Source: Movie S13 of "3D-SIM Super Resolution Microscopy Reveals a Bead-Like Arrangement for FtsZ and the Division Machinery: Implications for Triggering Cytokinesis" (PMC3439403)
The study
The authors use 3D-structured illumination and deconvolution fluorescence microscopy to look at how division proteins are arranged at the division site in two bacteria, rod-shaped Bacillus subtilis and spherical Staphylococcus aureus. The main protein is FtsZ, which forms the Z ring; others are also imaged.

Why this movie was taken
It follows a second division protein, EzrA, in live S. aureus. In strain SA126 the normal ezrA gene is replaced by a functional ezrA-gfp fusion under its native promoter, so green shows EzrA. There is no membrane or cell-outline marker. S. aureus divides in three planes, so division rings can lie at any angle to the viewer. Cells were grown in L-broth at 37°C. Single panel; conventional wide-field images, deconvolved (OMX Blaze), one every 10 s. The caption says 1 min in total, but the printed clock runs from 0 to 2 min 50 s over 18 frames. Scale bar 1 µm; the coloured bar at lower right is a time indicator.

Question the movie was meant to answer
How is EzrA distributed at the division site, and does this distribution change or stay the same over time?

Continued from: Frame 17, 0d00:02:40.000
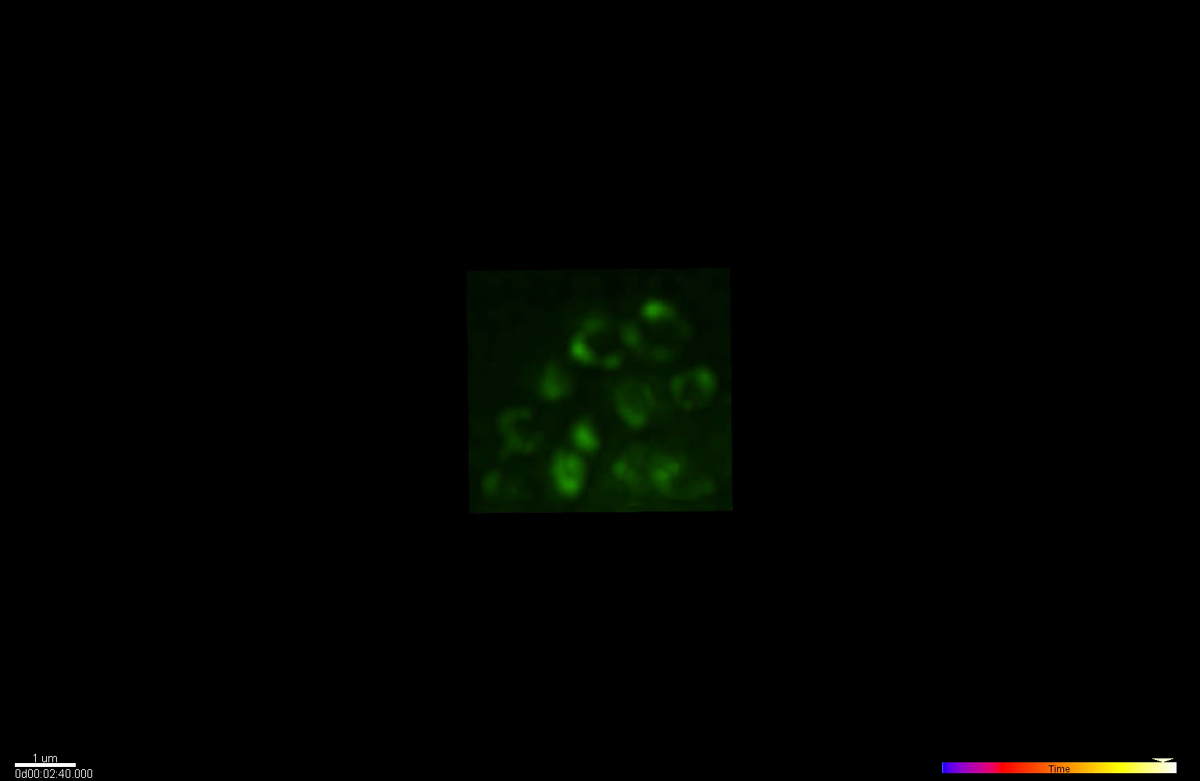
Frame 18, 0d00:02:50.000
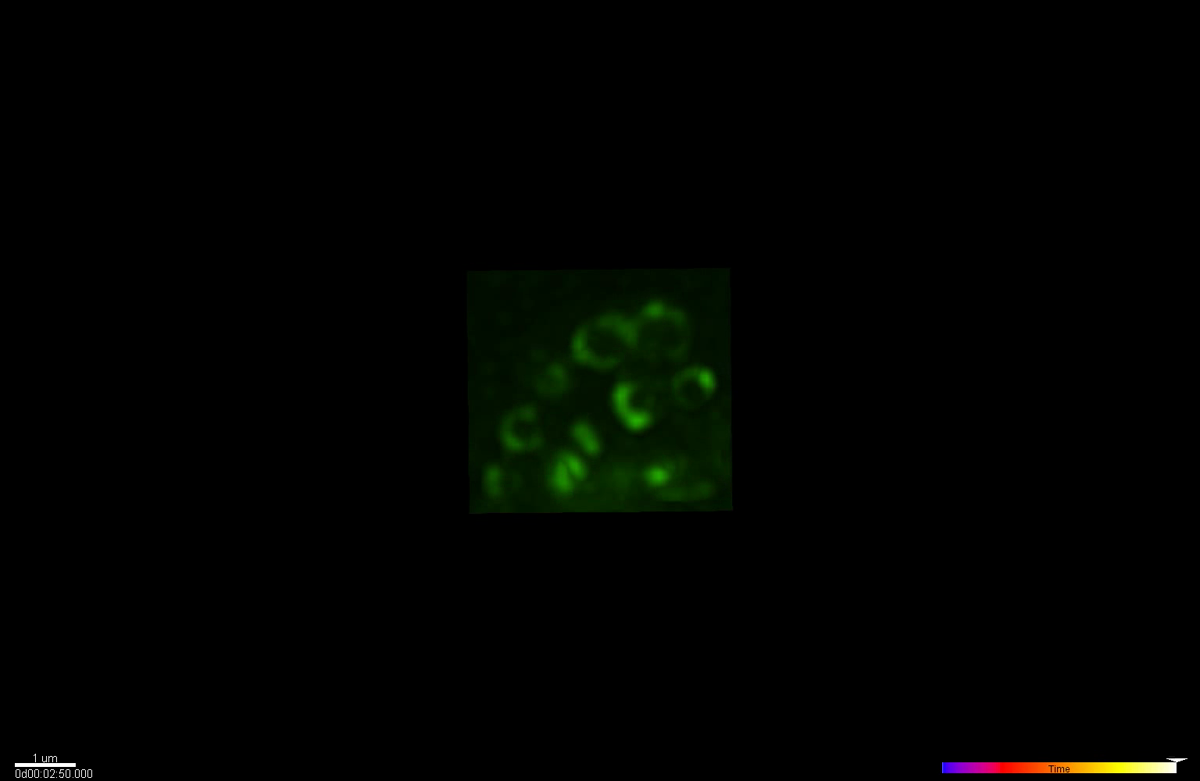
EzrA is again strongest on the central ring's long-favoured flank and adjoining end, in a horseshoe with little EzrA on the opposite side. The ring's centre is clear again, so better focus explains much of this return, and the flank had probably kept its EzrA while blurred. EzrA probably binds there repeatedly, perhaps because FtsZ is denser, even though individual patches do not last; a steady tilt of the ring could also favour one side.

Many structures sharpen together, but focus explains the differences between rings less easily. The right-edge ring's EzrA condenses into one focus on its outer flank, while the inner large ring's separate patches merge into a nearly continuous band and its neighbour's crest focus weakens. The elongated body again shows two bands, supporting a tilted ring, and the small body beside it narrows to a bar, probably a ring seen edge-on. The large cell's patches give way to a single focus, so its earlier band has not become a complete ring.

Over 2 min 50 s, the clearly face-on rings keep nearly the same size while their EzrA stays uneven and rearranges, so exchange or movement outpaces constriction; this series cannot say which.

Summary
EzrA, a membrane-anchored protein known from other work to bind FtsZ and help recruit other division proteins, marks the division rings of these *S. aureus* cells. At 0 s it already lies in uneven arcs and beads around rings roughly 0.6–1 µm across. The rings stay in place while their EzrA pattern changes at nearly every 10 s step. The central ring is a horseshoe at 20 s, closed with one compact focus at 1 min 10 s, strongest at one end at 1 min 50 s, back on the flank 10 s later, and a strong horseshoe at 2 min 50 s. The right-edge ring's outer arc fades and returns repeatedly (weak at 10 s, back at 20 s, weak at 1 min 10 s, a focus at 2 min 50 s). The leftmost ring moves through opposed caps, a whole ring, and a faint closed ring at 2 min 10 s. EzrA probably exchanges with a membrane pool or moves with turning-over FtsZ, since clearly face-on rings do not measurably constrict.

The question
EzrA is distributed unevenly around the division site, and this distribution changes within 10–20 s while the ring persists. The movie answers the main question fairly clearly. The best evidence is where the pattern moves but total ring signal barely changes: the leftmost ring from 10 to 20 s, the central ring from 50 s to 1 min, and the right-edge ring from 2 min 20 s to 2 min 40 s. Rings often dim as their centres fill in, so focus probably explains many whole-ring losses, such as the right-edge ring at 10 s and the central ring at 2 min 30–40 s. The mechanism remains unanswered. In *S. aureus*, septal synthases move at about 15–16 nm/s and treadmilling FtsZ about four times faster [PMC10994846], so a patch moving with FtsZ could pass about a third of the way round the central ring between frames. Eighteen frames at 10 s agree with the printed 2 min 50 s, so the caption's 1 min is probably wrong.

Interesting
1. EzrA favours one half of the central ring throughout and, less strictly, the outer flank of the right-edge ring, whereas the leftmost and inner large rings lose any resemblance to their earlier pattern within about 80 s. FtsZ might be denser on the favoured sides, or those rings might be tilted. I am confident of the bias, but not its cause. Two-colour EzrA–FtsZ imaging in upright, immobilised cells would test it.

2. EzrA switches from the outer to the inner flank of the right-edge ring at 2 min 30 s and is back 10 s later. In *S. aureus*, EzrA patches move around new division sites with FtsZ and are sensitive to the FtsZ inhibitor PC190723 [PMC10994846]; whether that happened here is a guess. Imaging every 1–3 s, single-molecule tracking and PC190723 could separate sliding from exchange.

3. EzrA in the large cell is a mottled disc until about 1 min 40 s, then a narrower band with two foci from 1 min 50 s, a single bar at 2 min 30 s, patches at 2 min 40 s and one focus at 2 min 50 s. This could be early assembly of a new ring seen edge-on, or another level of the cell passing through focus; confidence is low. A membrane dye, z-stacks and longer imaging would show whether a septum follows there.

